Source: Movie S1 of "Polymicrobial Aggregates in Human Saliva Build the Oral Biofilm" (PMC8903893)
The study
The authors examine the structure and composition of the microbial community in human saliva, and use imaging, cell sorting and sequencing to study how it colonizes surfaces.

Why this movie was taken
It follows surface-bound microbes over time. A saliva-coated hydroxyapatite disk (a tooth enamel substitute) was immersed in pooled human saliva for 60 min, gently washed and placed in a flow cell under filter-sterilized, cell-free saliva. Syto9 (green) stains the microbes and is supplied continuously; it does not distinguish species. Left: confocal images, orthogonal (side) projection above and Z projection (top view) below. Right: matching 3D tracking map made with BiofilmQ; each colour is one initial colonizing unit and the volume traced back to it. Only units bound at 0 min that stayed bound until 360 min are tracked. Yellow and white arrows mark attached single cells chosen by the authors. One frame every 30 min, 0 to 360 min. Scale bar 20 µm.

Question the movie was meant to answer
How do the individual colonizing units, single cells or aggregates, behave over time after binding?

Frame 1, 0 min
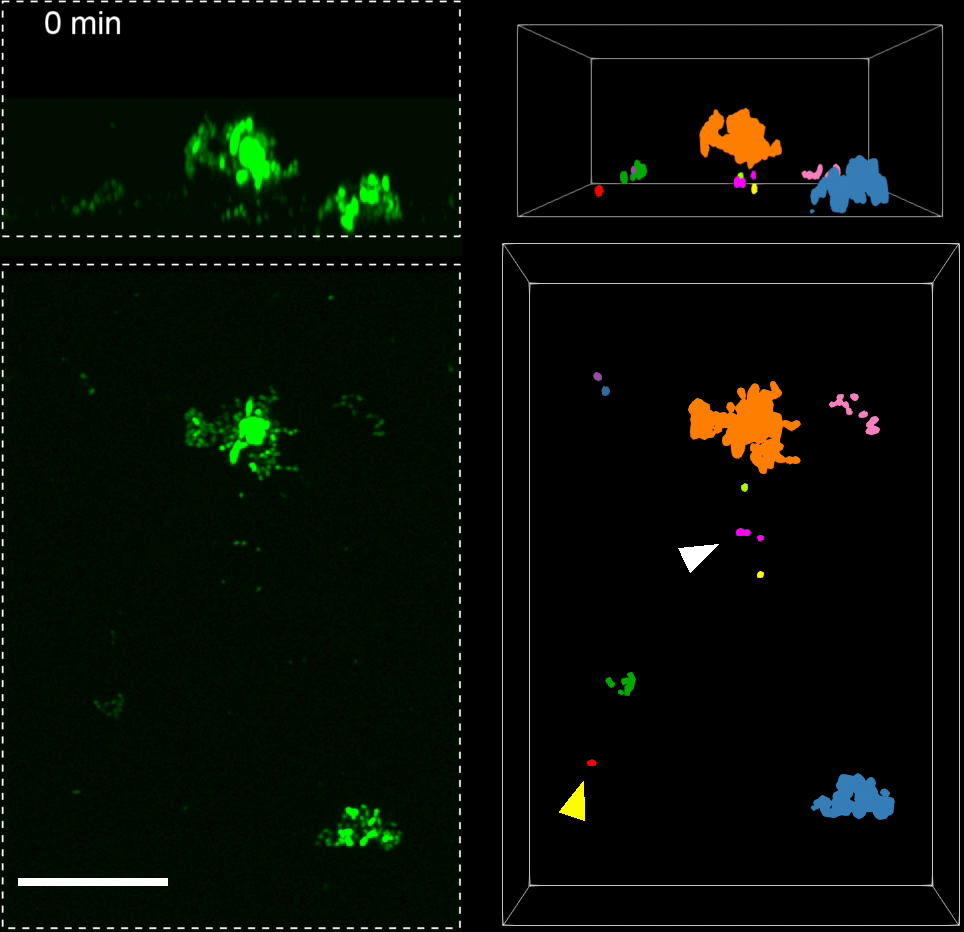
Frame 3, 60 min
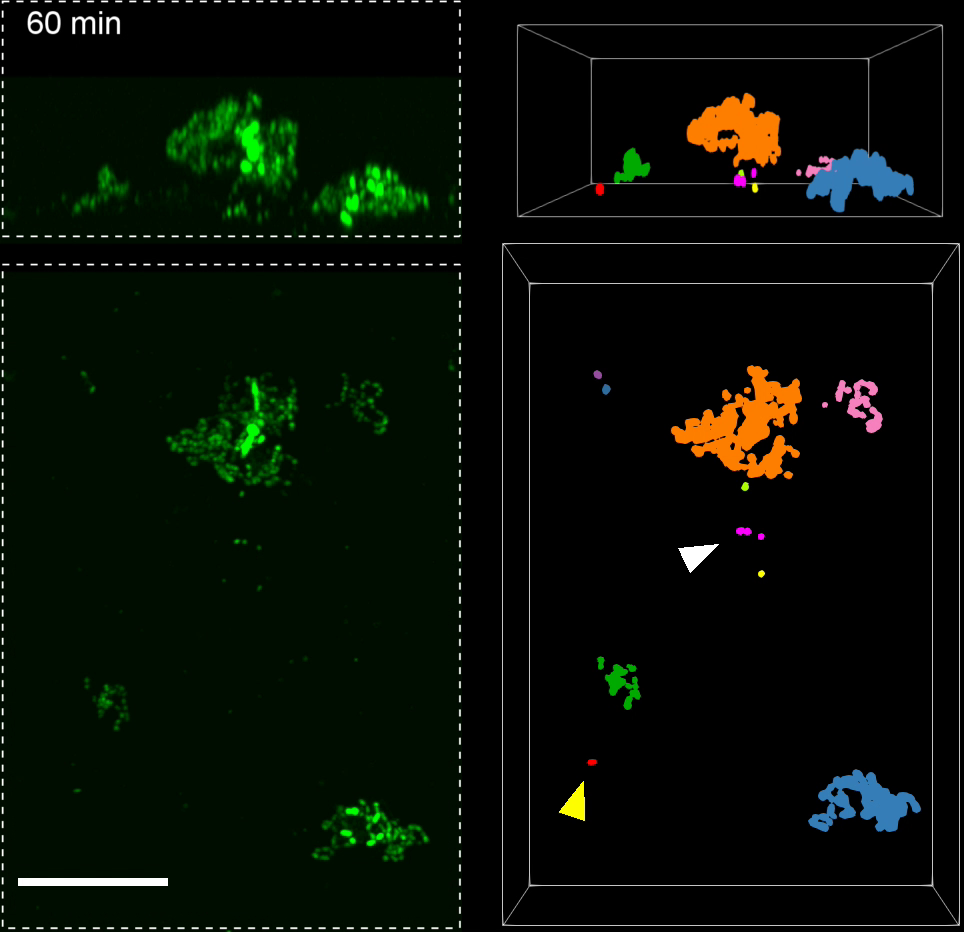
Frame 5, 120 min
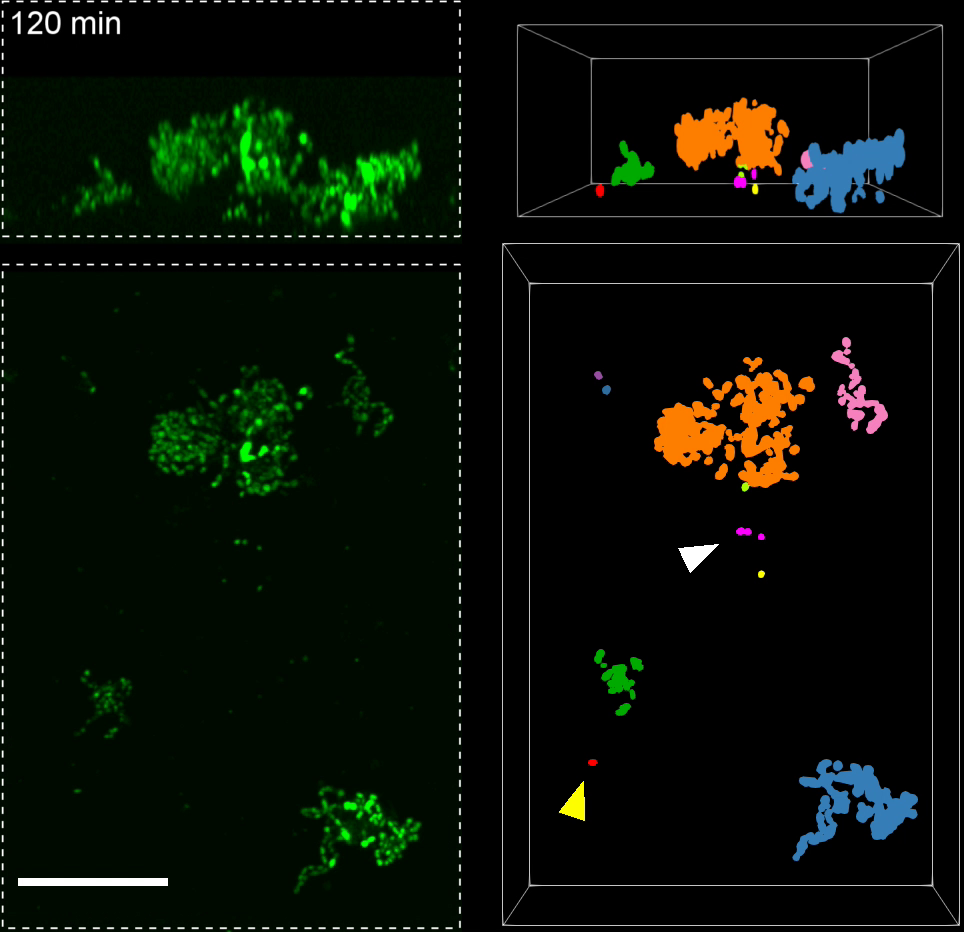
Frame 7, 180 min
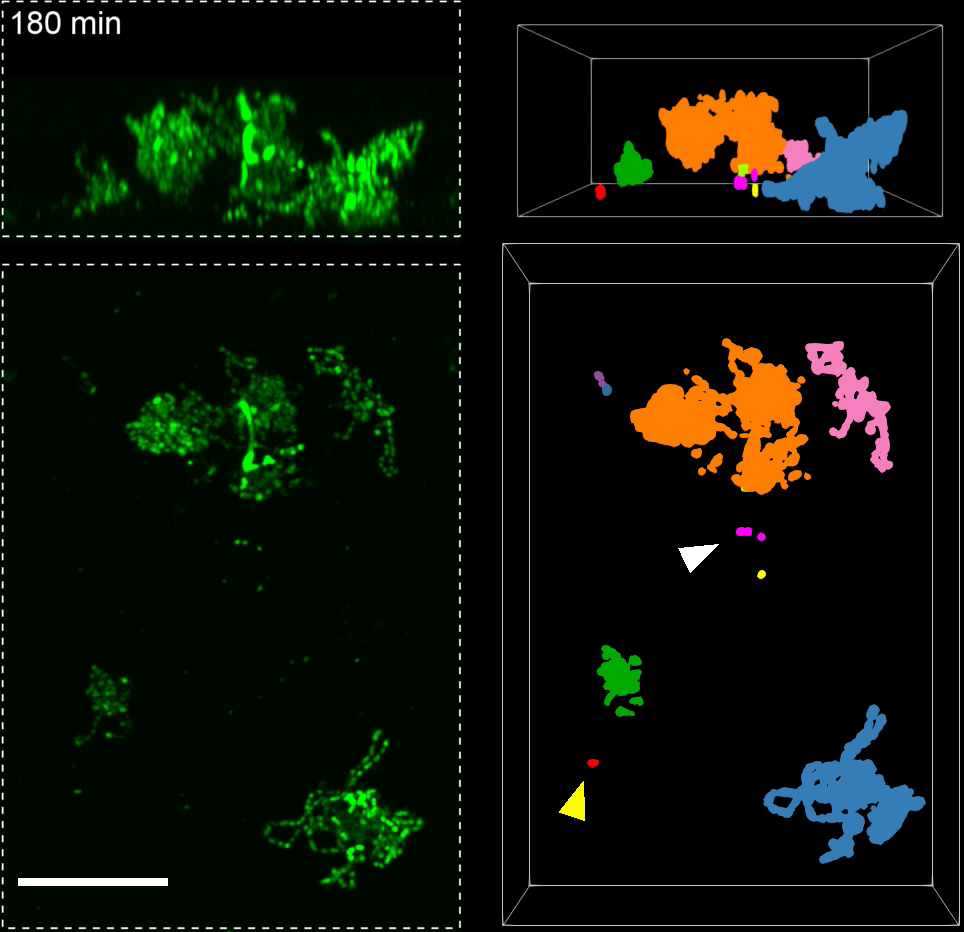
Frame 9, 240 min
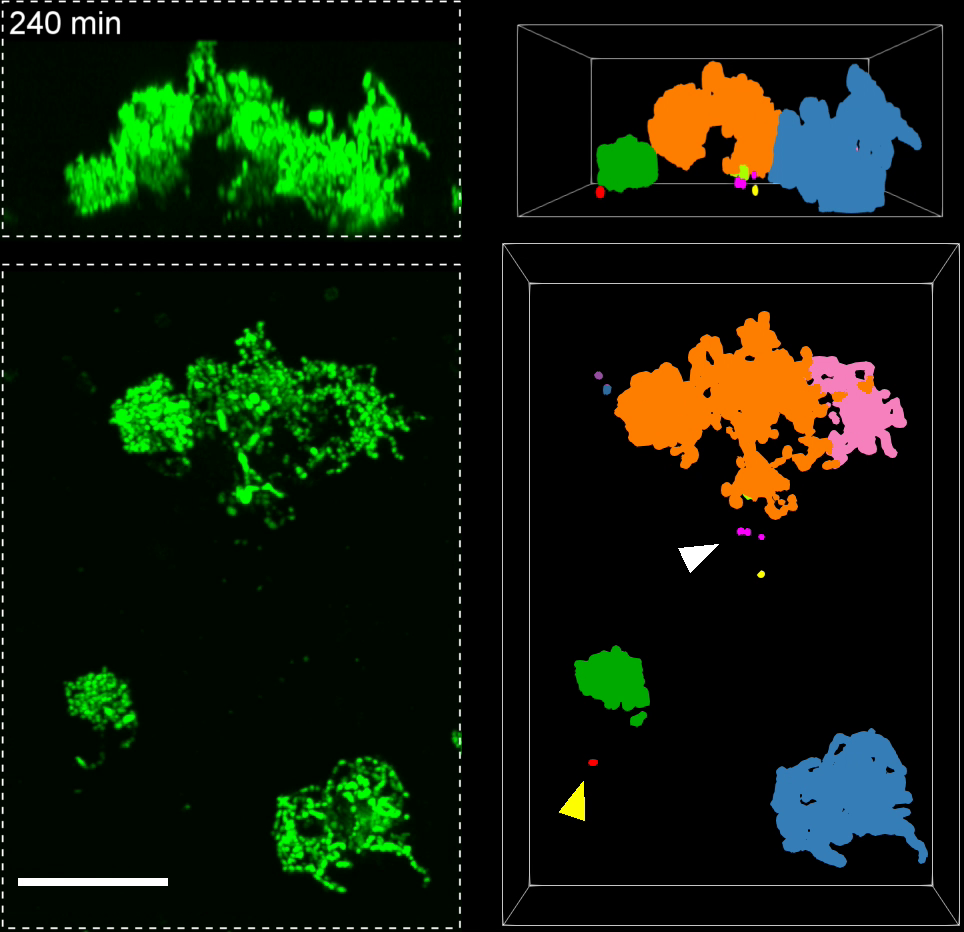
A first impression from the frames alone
Clusters that begin as a handful of stained spots grow into large masses, while pairs and a loose trio of cells do nothing. Seen: at 0 min both small clusters show only a few dim spots, yet by 360 min one is a ball about 14 µm across and the other has become a dense flank of the merged community. The white-arrowed group already contains two or three neighbouring cells and another tracked pair lies close together, but neither builds a colony. Inference: the difference may not be aggregate size or having a neighbour as such. A few cells can suffice if they share matrix, host material, species identity or recent activity. The relative growth of the smallest clusters may exceed that of the large aggregates.

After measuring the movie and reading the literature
Small clusters boomed while stray cells stayed static
In one field on a tooth-like surface, two clumps that began with roughly 8 to 12 visible bacteria grew into large masses in six hours while a nearby pair and loose trio did not visibly multiply, a split the authors already report because they count those clumps as aggregates and the pair and trio as "single cells".

What cannot be tested comes first: no viability, species, matrix or activity label exists in these movies, so cause stays open, and one confocal field supplies few units.

The observation is real. Both small clusters (2 of 2) grew, as did both large aggregates, while 0 of 3 named small units visibly multiplied. The compact cluster starts with 8 resolved spots, shows 15-16 at 30 min, and becomes a mass 12.8 um across, its projected area rising from 4.9 to 138.9 um2; the elongated one goes from 11 to 19 spots in the first interval. The white-arrow pair with its third cell, the upper-left pair and the yellow-arrow cell stay put until neighbours arrive. Two unnamed dim spots brighten and widen and remain ambiguous.

Artefacts do not remove the result. Lowering the threshold reveals no extra founders. But static cells double in brightness by 150 min, which inflates early growth, and spot counts flatten after 30 min as cells overlap. Faster relative growth of small clusters is only suggestive: 28- and 23-fold map area against 6- and about 10-fold, with saturation and an unreliable orange starting size.

The contrast is in the paper. Its "single cells" include up to five cocci, and Fig 4c puts the trio and pair in that class and both small clusters among aggregates. It reports 42% of single-cell units increasing against 79% of aggregates. An S. mutans study found the same static/dynamic split. The movie therefore does not show that size is irrelevant; its units fall on either side of the authors' cut.

I ran a further test in Movie S2. Of 18 trackable objects, 8 grew at least 1.5-fold by 120 min: 4 of the 12 smallest and 4 of the 6 larger. Starting area did not predict fold growth (Spearman 0.14, P 0.58). So tiny objects are not uniformly inert, including the one labelled "Bacteria alone". The higher frequency among larger objects goes against a pure activity account and suits a founder lottery or a genuine benefit of aggregation; the sample cannot decide, and objects may hide several cells.

I still lean, at 45%, to prior activity: the growing clusters look like chains, which in streptococci record recent division. Sonicated saliva of similar composition growing minimally is the strongest evidence against.

Verdict: observation confirmed and already reported by the source; interpretation partly supported; cause untested.

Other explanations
(1) Aggregation itself promotes growth, by matrix or cross-feeding (authors' reading; 30%). For: dispersed-saliva experiment; 79% against 42% of units increasing. Against: some "single-cell" units grow strongly and 4 of 12 smallest S2 objects grow. Not testable in S1.
(2) Founder lottery: each cell has an independent chance of being active, so 8-12 cells rarely all fail (20%). For: S2 growth frequency is higher in larger objects (4 of 6 against 4 of 12) with no trend in rate among growers (Spearman 0.12, P 0.78, n=8), as a lottery would give. Against: visible spots nearly double across both clusters by 30 min, though individual cells were not followed.
(3) Static cells are dead or cannot grow aerobically in saliva. Overlaps the best explanation and (2); cannot be separated. For: richness fall. No viability stain.
(4) Hidden cells, stain or display artefact (5%). For: stain ramp and saturation. Against: threshold-independent counts and resolved new spots.
(5) Recruitment of drifting cells. For: a chain enters at lower left. Against: filtered medium and contiguous expansion.
Relative growth: area^1.5 gives roughly 3-9 times more increase for green and pink than for the two large units, but saturation, orange's shrinking core, occlusion and merging make this suggestive in 2 against 2 units; S2 shows no inverse relation between size and fold growth.

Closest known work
PMC8903893 (source, opened): same field and conclusion. Nearest other paper, PMC7070081 (opened, passages): S. mutans on hydroxyapatite, colonizers of 1-5, 6-50 and 51-300 cells; 60% static, most single cells do not build microcolonies, clusters reach 100-1000 um3, and static units occur regardless of volume or cell number. Same split and method; differs by one species and sucrose. PMC4807362 (opened, passages): P. aeruginosa aggregates grow slower or faster than single cells depending on density; there single cells do grow. PMC10117806 (opened, passages): lag shortens with founder number in droplets; not surface-bound or oral. PMC4774936 (search abstract only): aggregate shape modelled. What is left as new: only the untested idea that chain-like clusters are already-dividing lineages, and the small S2 count.

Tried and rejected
Hidden dim cells at 0 min: lower thresholds added none. Pure display gain at 240 min: static cells dim while clusters brighten. True volumes: not possible from saturated projections and an occluded side view. Late growth of the white-arrow group and pair: neighbouring masses entering the window. "All smallest units are inert": 4 of 12 grew in S2. Starting size predicts fold growth: no correlation in S2, n=18, weak power, 22 of 40 objects lost or excluded. One search on growth history returned nothing relevant. Following each founder cell to division was not possible: chains rearrange between 30 min frames.

